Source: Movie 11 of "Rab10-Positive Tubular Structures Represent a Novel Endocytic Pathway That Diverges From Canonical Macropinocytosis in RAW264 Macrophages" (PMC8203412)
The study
The authors film live RAW264 mouse macrophages to follow the small GTPase Rab10 during macropinocytosis, the uptake of fluid through cell-surface ruffles and cups. In most experiments cells also carry photoactivatable Rac1 (PA-Rac1), which blue light switches on and darkness switches off, to drive ruffling and cup formation.

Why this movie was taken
It is one of a set pairing Rab10 with markers of known endocytic compartments. The cell expresses mCherry-Rab10 (red) and mCitrine-LAMP1 (green), a marker of lysosomal compartments. Three panels show the same field: left, LAMP1; middle, Rab10; right, merge, where overlap looks yellow. Repeated PA-Rac1 ON-OFF cycling was probably used, as in most of the paper, but the caption does not say so. No drug is mentioned. Playback is ×80 real speed; the frame interval is not given and no clock is printed. Scale bar 10 µm.

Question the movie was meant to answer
Where are the Rab10 and LAMP1 signals over time, how do the labelled structures change, and to what extent, if any, do the two signals come together?

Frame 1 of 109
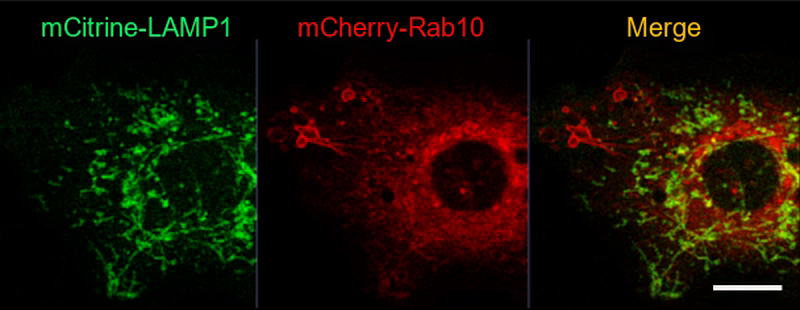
This macrophage already keeps its two membrane systems largely apart: Rab10 marks fluid-filled compartments near the cell margin, while LAMP1 marks lysosomes gathered mostly deeper in the cell. In macropinocytosis, Rac1-driven actin raises ruffles that fold into cups and trap fluid. Macropinosomes that seal usually move inward, exchange early for late Rab proteins and fuse with LAMP1-bearing lysosomes, though some cups fail and return to the surface. Rab10 is a GTPase that works on membranes when GTP-bound and is known from other cells for exocytic and recycling traffic and for membrane tubules. The movie asks whether Rab10 compartments ever join the lysosomal route.

Here Rab10 outlines several rings at the margin, probably macropinosomes or cups still open to the surface, and from one cluster thin, straight tubules run toward the nucleus, as if drawn along microtubules. Neither rings nor tubules carry obvious LAMP1. A Rab10 pool also surrounds the nucleus, probably Golgi or recycling membranes plus cytosolic protein. LAMP1 fills a branching network of tubular lysosomes, a form known from activated macrophages. The signals overlap mainly beside the nucleus, where crowded organelles and diffuse Rab10 could coincide without sharing a membrane. One frame cannot show whether Rac1 is on.

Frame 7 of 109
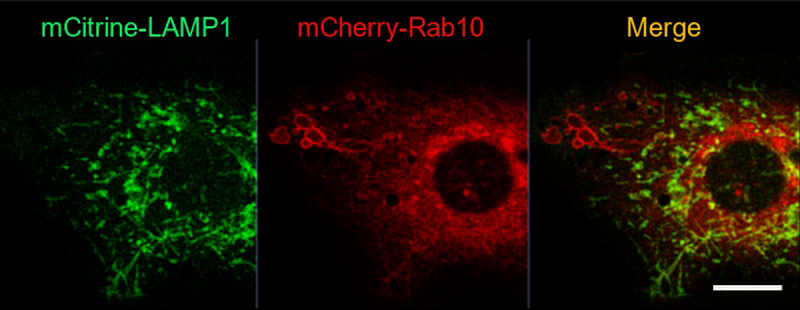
The Rab10 compartments at the margin are being remodelled while staying outside the LAMP1 system. Within the cluster, the angular body has become a set of adjoining rounded and oval rings, and the outermost, once faint ring now has a brighter, irregular outline. This could reflect Rab10 recruitment, membrane rearrangement or more of the ring entering focus. The inward tubules persist, but the straight fan has given way to a longer, slightly wavy strand reaching toward the nucleus. Motor pulling along microtubules probably extends it, though nothing here labels either.

A separate ring nearby shrinks and dims without gaining LAMP1. It may be losing fluid or membrane, or leaving the focal plane, so its fate remains open.

The lysosomal tubules shift and change shape throughout the interval, and a long strand beside the nucleus is lost early, yet none visibly docks on the Rab10 cluster. Dark vacuoles deeper in the cytoplasm lack a Rab10 rim, so Rab10 does not coat every vacuole.

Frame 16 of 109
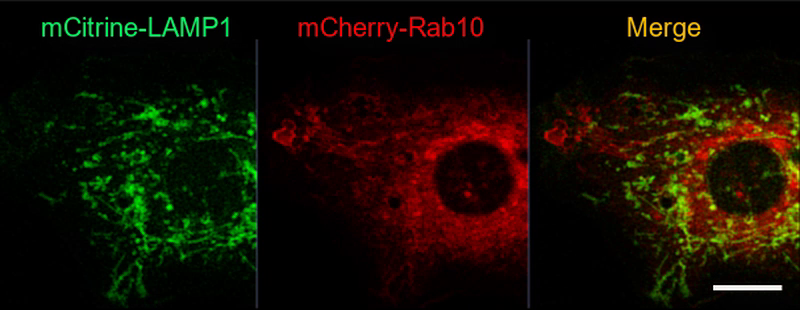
The larger Rab10 compartment in the marginal cluster collapses without first becoming lysosomal. Its adjoining rings simplify slowly into one main oval outline with a notch, perhaps by fusion, although rearrangement or a shift in focal plane could look the same. The oval then shrinks quickly into a compact body and is gone at the next exposure, leaving small Rab10 spots and ringlets. Its outermost neighbour stays bright, though more irregular, so a simple focus drift of the whole area is unlikely.

A LAMP1 body does touch this compartment. It sits in the notch between the merging rings and stays beside the shrunken remnant, but LAMP1 never spreads around the rim. Local contact or fusion just before the collapse can't be excluded; ordinary maturation into a lysosome is not seen. The vacuole probably lost its fluid by reopening to the surface, or lost membrane through its tubules. Those inward tubules persist during the slow phase, then give way to a hazy fan of fainter streaks as the rim vanishes, consistent with membrane leaving by this route but not proof of it.

Meanwhile, lysosomal tubules keep rearranging, with longer strands forming beside the nucleus and on the cluster's side of the cell.

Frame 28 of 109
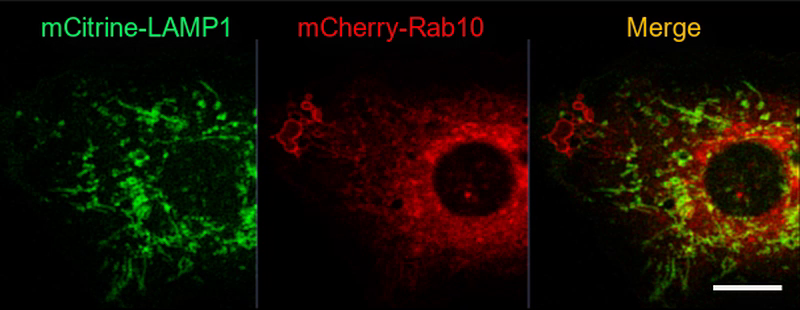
The margin is rebuilding a large Rab10 compartment from the neighbour that survived the collapse, and it still doesn't become lysosomal. First a small ring lying against this survivor becomes continuous with it, giving a notched outline, which suggests fusion of two Rab10 membranes. The joined body then widens from roughly 2 to 3 µm into a lobed profile, and from about the middle of the interval small rings become distinct beside it. These could be new cups or macropinosomes recruiting Rab10, or existing ones swelling or entering focus; a fresh Rac1 pulse is possible but not shown. As the rings grow, the long inward Rab10 streaks fade to short, faint threads, so this expansion occurs without a prominent tubule array.

LAMP1-bearing bodies reach the outer cytoplasm and the cluster itself, yet the Rab10 rims gain no sustained LAMP1, so proximity alone does not bring conversion. The long lysosomal strands on that side give way to shorter pieces, through fission or movement out of focus. Beside the nucleus, one small dark vacuole is ringed by LAMP1 without a Rab10 rim, probably a more mature endocytic compartment. A larger dark vacuole nearby, also without Rab10, has LAMP1 against only part of its edge, so it looks less mature.

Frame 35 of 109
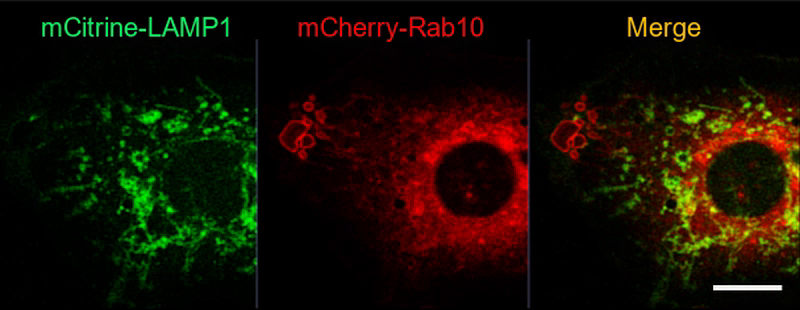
The recovering Rab10 compartment is becoming rounder and fuller, still without acquiring a lysosomal membrane. Its lobed outline tightens into a smoother polygon, with smaller Rab10 rings pressed against or overlapping its nuclear side. Fluid filling, or absorption of lobes into one body, probably stretches the rim taut. The small rings could be docking, fusing or budding, but none is clearly seen to merge. Fine Rab10 threads still reach inward, so some tubular membrane persists, though nothing like the early fan.

A LAMP1 body now lies within the cluster, between the large compartment and a smaller ring, yet LAMP1 does not spread around either rim. That suggests close contact or overlap in depth rather than fusion, although a brief exchange could be missed.

Deeper in the cell, the LAMP1-ringed vacuole keeps its coat and still lacks a Rab10 rim. Lysosomes nearby keep rearranging: strands along the nucleus break up or leave focus, while others gather into compact clumps.

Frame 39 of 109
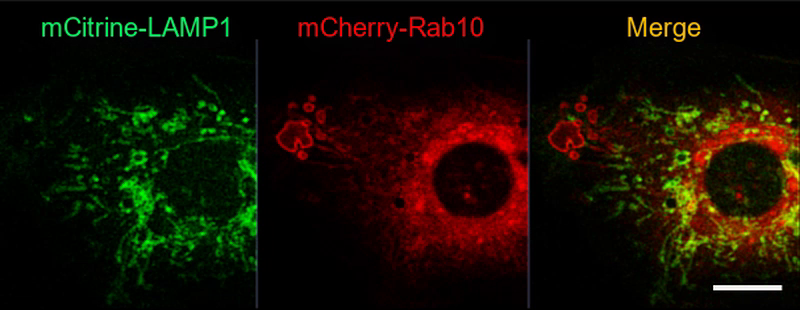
The Rab10 compartments at the margin now appear to be joining each other rather than lysosomes. The large compartment and the smaller ring pressed against its nuclear side give way to one lobed outline about 4.5 µm across, with a short cleft where their shared boundary had been. This favours homotypic fusion, the cleft being a remnant of the partition, although folding of a single rim or a small change in focal plane could look similar. Separate ringlets persist around it, so not all of the cluster merges. Fine Rab10 threads toward the nucleus become slightly clearer, so some tubular membrane remains.

The LAMP1 body in the cluster stays next to the fused compartment throughout, yet LAMP1 does not spread around the rim. Lasting closeness is therefore not enough to convert this membrane, although a small local exchange could be missed.

Lysosomes reorganise faster: the thick strand below the nucleus breaks into short pieces or leaves focus, while a curved tubule forms or enters focus nearby and clumps above the nucleus loosen. The LAMP1-ringed vacuole keeps its identity.

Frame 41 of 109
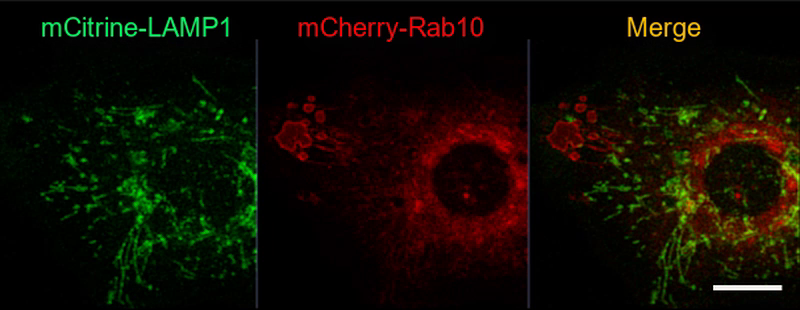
The cell is probably being sampled at a different depth here, rather than reorganising its membranes. Between one exposure and the next both markers dim, the LAMP1-ringed vacuole and the dark vacuole beside it lose their crisp outlines, and LAMP1 spots appear across the nucleus. Simultaneous change throughout the cell fits a focal shift better than coordinated lysosome remodelling, so the long LAMP1 tubules now fanning away below the nucleus may already have been there.

The new plane is still informative. The large Rab10 compartment keeps its lobed outline and cleft. Its rim dims along with the rest of the cell, while the haze of Rab10 across its interior dims much less, as expected if the section lies nearer the membrane capping the vacuole. Several Rab10 tubules extend from its nuclear side more clearly than before, showing that the tubular network lies partly at another level. A LAMP1 body remains beside the vacuole, but neither the rim nor the grazed surface has an obvious LAMP1 coat, which extends the separation beyond the earlier plane.

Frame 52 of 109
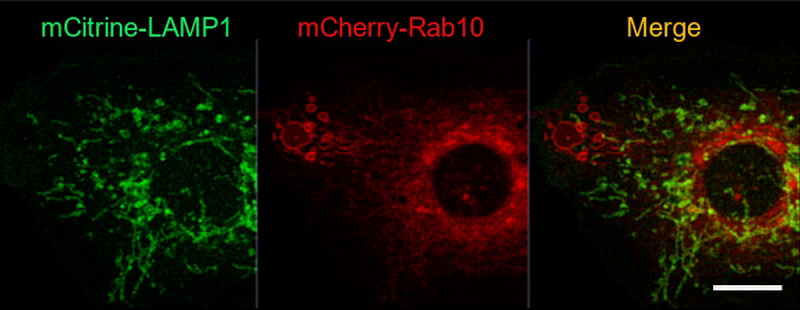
The large Rab10 compartment completes its smoothing into a single body without becoming lysosomal. Its cleft and lobes are lost in the first half of the interval as its profile contracts from about 4.2 to 3.8 µm, leaving a nearly round outline that widens slightly by the end. That fits a fused vacuole relaxing under membrane tension, and makes a persistent partition less likely. The Rab10 haze across its interior begins to clear, and LAMP1 outlines beside the nucleus start to sharpen. A gradual return of focus toward the vacuole's equator explains both, and could also account for some of the change in size.

Rab10 tubules multiply on the nuclear side, with faint streaks reaching further inward by the end. LAMP1 tubules now lie among them, some running in parallel and partly overlapping. Both may follow the same microtubules, so this need not mean a shared membrane. The vacuole's rim gains no LAMP1 coat.

Beside the nucleus, the larger dark vacuole without Rab10 behaves differently: LAMP1 builds up around more of its edge. Elsewhere the long parallel tubules below the nucleus give way to shorter, bent and apparently branched ones, through fission, fusion, movement or the changing focal plane.

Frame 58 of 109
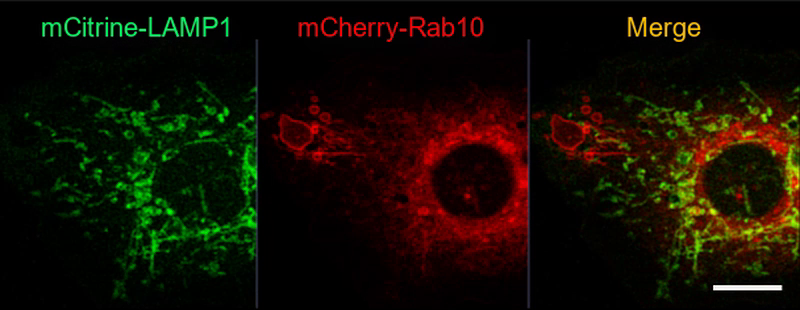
The large Rab10 compartment is probably absorbing a smaller neighbour while continuing to send membrane inward as tubules. Its round body gains a lobe on the side facing the cell edge, where small Rab10 profiles had lain, becomes pear-shaped, then draws the lobe in to leave an angular outline that is larger than before, about 4.3 µm across. Homotypic fusion followed by relaxation fits this order, though local deformation or another section through the vacuole could look similar. The round shape at frame 52 was therefore a passing state, not the end of remodelling.

A small ring on its inner flank becomes drawn out and less distinct as straight Rab10 tubules sharpen there, one reaching well toward the nucleus. LAMP1 tubules run alongside and partly over these strands, the closest association of the two networks so far. Shared microtubule tracks would explain it, but limited contact or exchange between tubules is possible. The vacuole's rim still lacks a LAMP1 coat.

Beside the nucleus, LAMP1 now surrounds most of the larger dark vacuole, which has no Rab10 rim, as expected for a maturing macropinosome. A small body nearby carries both signals throughout, though crowding could explain that overlap.

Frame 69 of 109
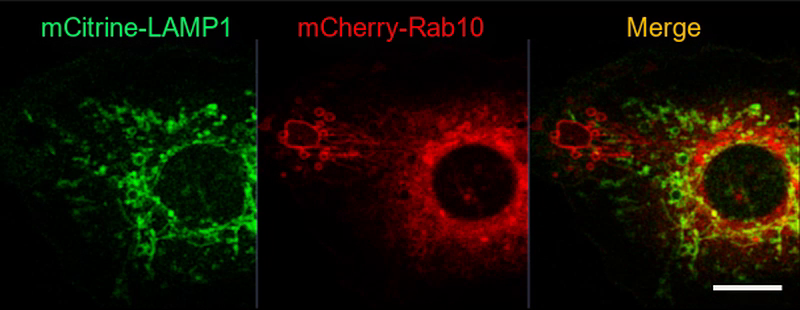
The large Rab10 compartment keeps growing even as tubules multiply on its nuclear side and small Rab10 rings gather around it. Its angular outline rounds up and then becomes box-like, while its profile widens from about 4.3 to 4.6 µm and the haze inside clears to leave a sharp, dark-centred rim. One or two prominent straight tubules are joined by a fan of fine strands reaching toward the perinuclear Rab10 pool. Growth during tubulation suggests that fluid and membrane supply, perhaps through fusion with neighbours, at least matches what the tubules draw off; a different section through the vacuole could also look larger. The new rings on its nuclear and outer sides could be budded pieces, incoming macropinosomes or profiles entering focus.

A LAMP1 body lies briefly along a short arc of the rim early on, then remains nearby as a short strand, yet LAMP1 does not spread around the vacuole.

The dark vacuole beside the nucleus, without Rab10, now has a continuous, bright LAMP1 ring. It has probably acquired lysosomal membrane, though lysosomes crowding around it and changing focus could contribute. The contrast shows that the cell can coat a vacuole with LAMP1 while the Rab10 vacuole stays uncoated. Many slender lysosomal tubules in the outer cytoplasm are lost, with LAMP1 appearing more as clumps and small rings near the nucleus.

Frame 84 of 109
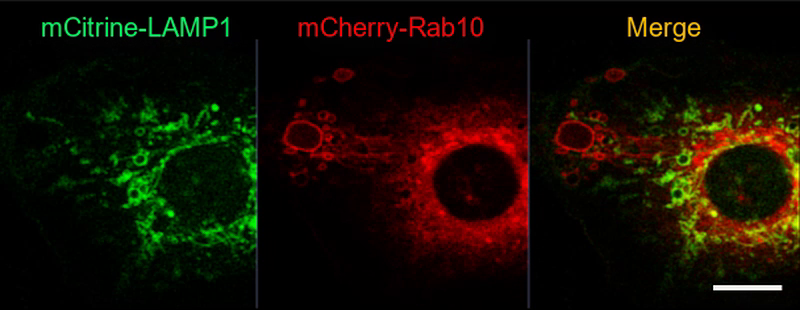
A second site at the cell margin is probably forming a new Rab10 compartment, again with no LAMP1. Two faint, broad Rab10 patches strengthen there early; one fades, while the other contracts into a brighter, compact body with a rim by the end. A ruffle or cup closing into a macropinosome while Rab10 accumulates would fit, but a compartment entering focus is also possible, and nothing here marks ruffles or sealing. On the opposite side of the main cluster, a very faint Rab10 ring with a dark centre also appears, perhaps another compartment beginning to recruit Rab10.

The large vacuole meanwhile relaxes from its box-like profile into a smooth oval and swells slightly further, to about 4.8 µm. Gain of membrane and fluid still matches or exceeds tubule export: the strands toward the nucleus persist, becoming wavier before straight segments reappear. A slender LAMP1 element passes close to its rim without coating it.

Beside the nucleus, LAMP1-ringed vacuoles persist without Rab10 rims and the newer LAMP1 ring brightens, while a long lysosomal tubule below the nucleus appears and is lost, so this network stays dynamic.

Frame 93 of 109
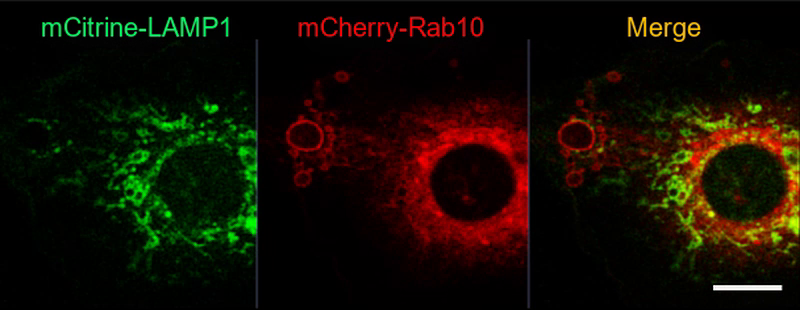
LAMP1 bodies now gather at the large Rab10 vacuole, the most extensive contact between them so far, but the vacuole is not visibly converted. The slender LAMP1 element seen nearby gives way to separate spots, and by the end several dot the vacuole's upper and nuclear-side rim. Strong LAMP1 lies on only about a tenth of the rim at most, whereas it encircles the Rab10-negative vacuoles beside the nucleus. The spots probably represent docking or brief contact, and local fusion can't be excluded, but Rab10 stays on the rim.

The vacuole becomes rounder and slightly smaller as its straight inward tubules fade in the second half to faint, broken streaks. Tubule export may be slowing, through scission or retraction, although the tubules could also have left focus. The faint ring on the other side of the cluster becomes brighter and better defined, probably by recruiting Rab10, while the compartment at the second marginal site contracts into a smaller, dimmer ring, so it is not growing steadily.

Beside the nucleus, LAMP1-ringed vacuoles cluster more closely, still without distinct Rab10 rims.

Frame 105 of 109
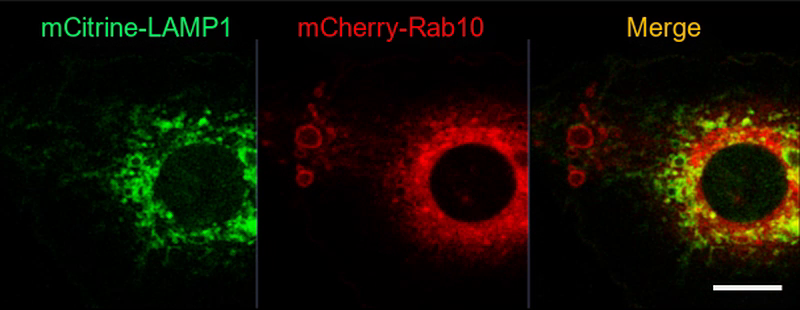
The large Rab10 vacuole is now collapsing, again without first becoming lysosomal. It descends from the neighbour that survived the first collapse, so a second vacuole in this marginal cluster meets the same end. It keeps its size, about 4.7 µm, for the first half of the interval, then contracts to about 4.2 and 3.2 µm at the last two exposures and dims, repeating the slow-then-fast course seen before. Its companion ring keeps its size and outline, so a local loss of fluid and membrane fits better than focus drift. Reopening to the surface would explain the speed, but no opening is visible. The inward Rab10 tubules were already fading to weak streaks, so a surge of tubule export is less likely to drive this final step.

Weak LAMP1 stays along a short arc of the rim until the vacuole contracts, but it thins rather than spreading into a coat. That fits docking or contact better than progressive lysosome fusion, though a role in the collapse can't be excluded. The Rab10 ring at the second marginal site fades away early, also without LAMP1.

Beside the nucleus, lysosomal tubules shorten and LAMP1-ringed vacuoles pack more tightly, still without distinct Rab10 rims.

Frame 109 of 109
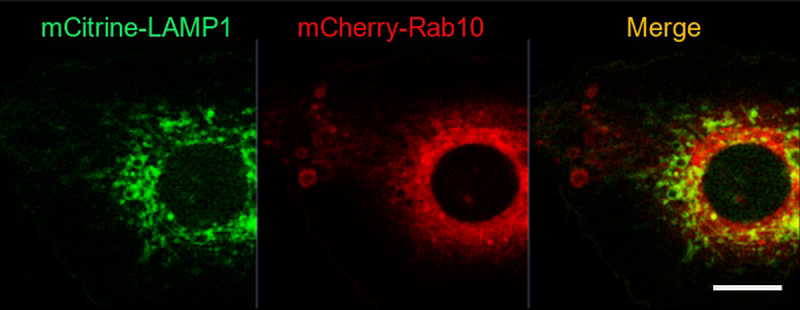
The large Rab10 vacuole completes its collapse without passing through a LAMP1-coated stage. Its still-distinct rim is lost between one exposure and the next, leaving a faint Rab10 patch that fades soon after. The companion ring stays in place and well defined, and the smaller ringlet beside it persists, so a general focus shift is unlikely. Loss this sudden, with no surge of tubules, fits reopening to the surface and emptying, the patch being collapsed membrane from which Rab10 dissociates or spreads. Rupture or rapid fragmentation remains possible, since nothing here marks the plasma membrane or the fluid.

LAMP1 does not accumulate at the collapse site, while LAMP1-ringed vacuoles beside the nucleus keep their coats without distinct Rab10 rims. Across the movie, marginal Rab10 vacuoles appear to fuse, tubulate and collapse outside the lysosomal route, whereas a vacuole lacking Rab10 became enclosed by LAMP1. Contacts at rims and tubules and the crowded perinuclear overlap leave limited exchange possible, but show no lysosomal conversion of a Rab10 vacuole.

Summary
In this macrophage, Rab10-rimmed vacuoles at the margin and LAMP1-bearing lysosomes deeper inside behave as largely separate systems. The Rab10 vacuoles are probably macropinosomes or cups still open to the surface. No clock is printed, so times are frame numbers; most exposures are held for two frames. At frame 1, a marginal Rab10 cluster sends straight tubules toward the nucleus. Its larger vacuole collapses by frame 16. A surviving neighbour appears to fuse with adjacent rings and smooths into one round vacuole by frame 52, despite a probable focus shift at frame 41. It then grows, from about 4.0 to 4.8 µm by frame 84, even as tubules multiply. LAMP1 bodies gather at its rim around frame 93 without coating it. The vacuole contracts sharply from about frame 101 and disappears by frame 106, perhaps by reopening to the surface. Meanwhile a dark vacuole beside the nucleus, without Rab10, becomes enclosed by LAMP1, mainly between frames 28 and 69, and lysosomal tubules give way to mostly perinuclear rings and clumps.

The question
The movie answers clearly for the large marginal vacuoles and partly for the whole cell. Rab10 labels marginal rims, inward tubules and a perinuclear pool, while LAMP1 labels tubules, spots and deeper vacuole rims. Frames 1, 28, 52 and 84 show Rab10 rims without a LAMP1 coat, and frames 7–16 and 93–109 show two different Rab10 vacuoles collapsing uncoated. LAMP1 bodies touch rims around frames 11–15, 35–61 and 88–103, but strong LAMP1 never covers more than about a tenth of the large vacuole's rim. The Rab10-negative vacuole, by contrast, goes from partial to complete LAMP1 enclosure, so a LAMP1 coat is detectable here when it forms. LAMP1 tubules lie along Rab10 tubules around frames 45–60, and signals overlap beside the nucleus, where crowding prevents a verdict on shared membrane. Brief exchange, low LAMP1 levels and events outside the focal plane remain possible. One cell, without fluid or surface markers, cannot establish how vacuoles end. Companion Movies 9 and 10 are captioned as showing that Rab10 compartments also fail to acquire Rab5a and Rab10 tubules fail to acquire Rab7, which fits divergence before the early endosome stage.

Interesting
First, two fates run side by side: a Rab10-negative vacuole gains LAMP1 while Rab10 vacuoles grow, tubulate and collapse uncoated (frames 1–109). Rab10 may mark vacuoles that never seal or never mature. I am fairly confident of the contrast, less so of its cause, because lysosomes crowd around the perinuclear vacuole and focus wanders. A pH-sensitive surface probe with fluid-phase dextran would show which vacuoles are sealed and whether the Rab10 ones empty outward.

Second, Rab10 tubules extend toward the nucleus while their vacuole enlarges (frames 58–84), yet are faint before the final collapse (frames 93–105). They may recycle membrane without shrinking the vacuole or driving its collapse. I am confident of their orientation and moderately confident they fade, since focus could contribute. Companion Movie 5 shows such tubules along microtubules, so the early alignment with LAMP1 tubules may reflect shared tracks. Three-marker volume imaging of Rab10, LAMP1 and tubulin, with and without nocodazole, would test this.

Third, lysosomes shift from widespread branching tubules to packed perinuclear rings and clumps: the outer cytoplasm's share of LAMP1 falls from about 15% to 9% (frames 1 and 109). This could reflect altered motor transport, tubule fission, swelling or light stress. I am moderately confident in the redistribution, but not its cause. Volume imaging of cells with and without PA-Rac1 under matched light, plus cells given minimal illumination, would help separate these.

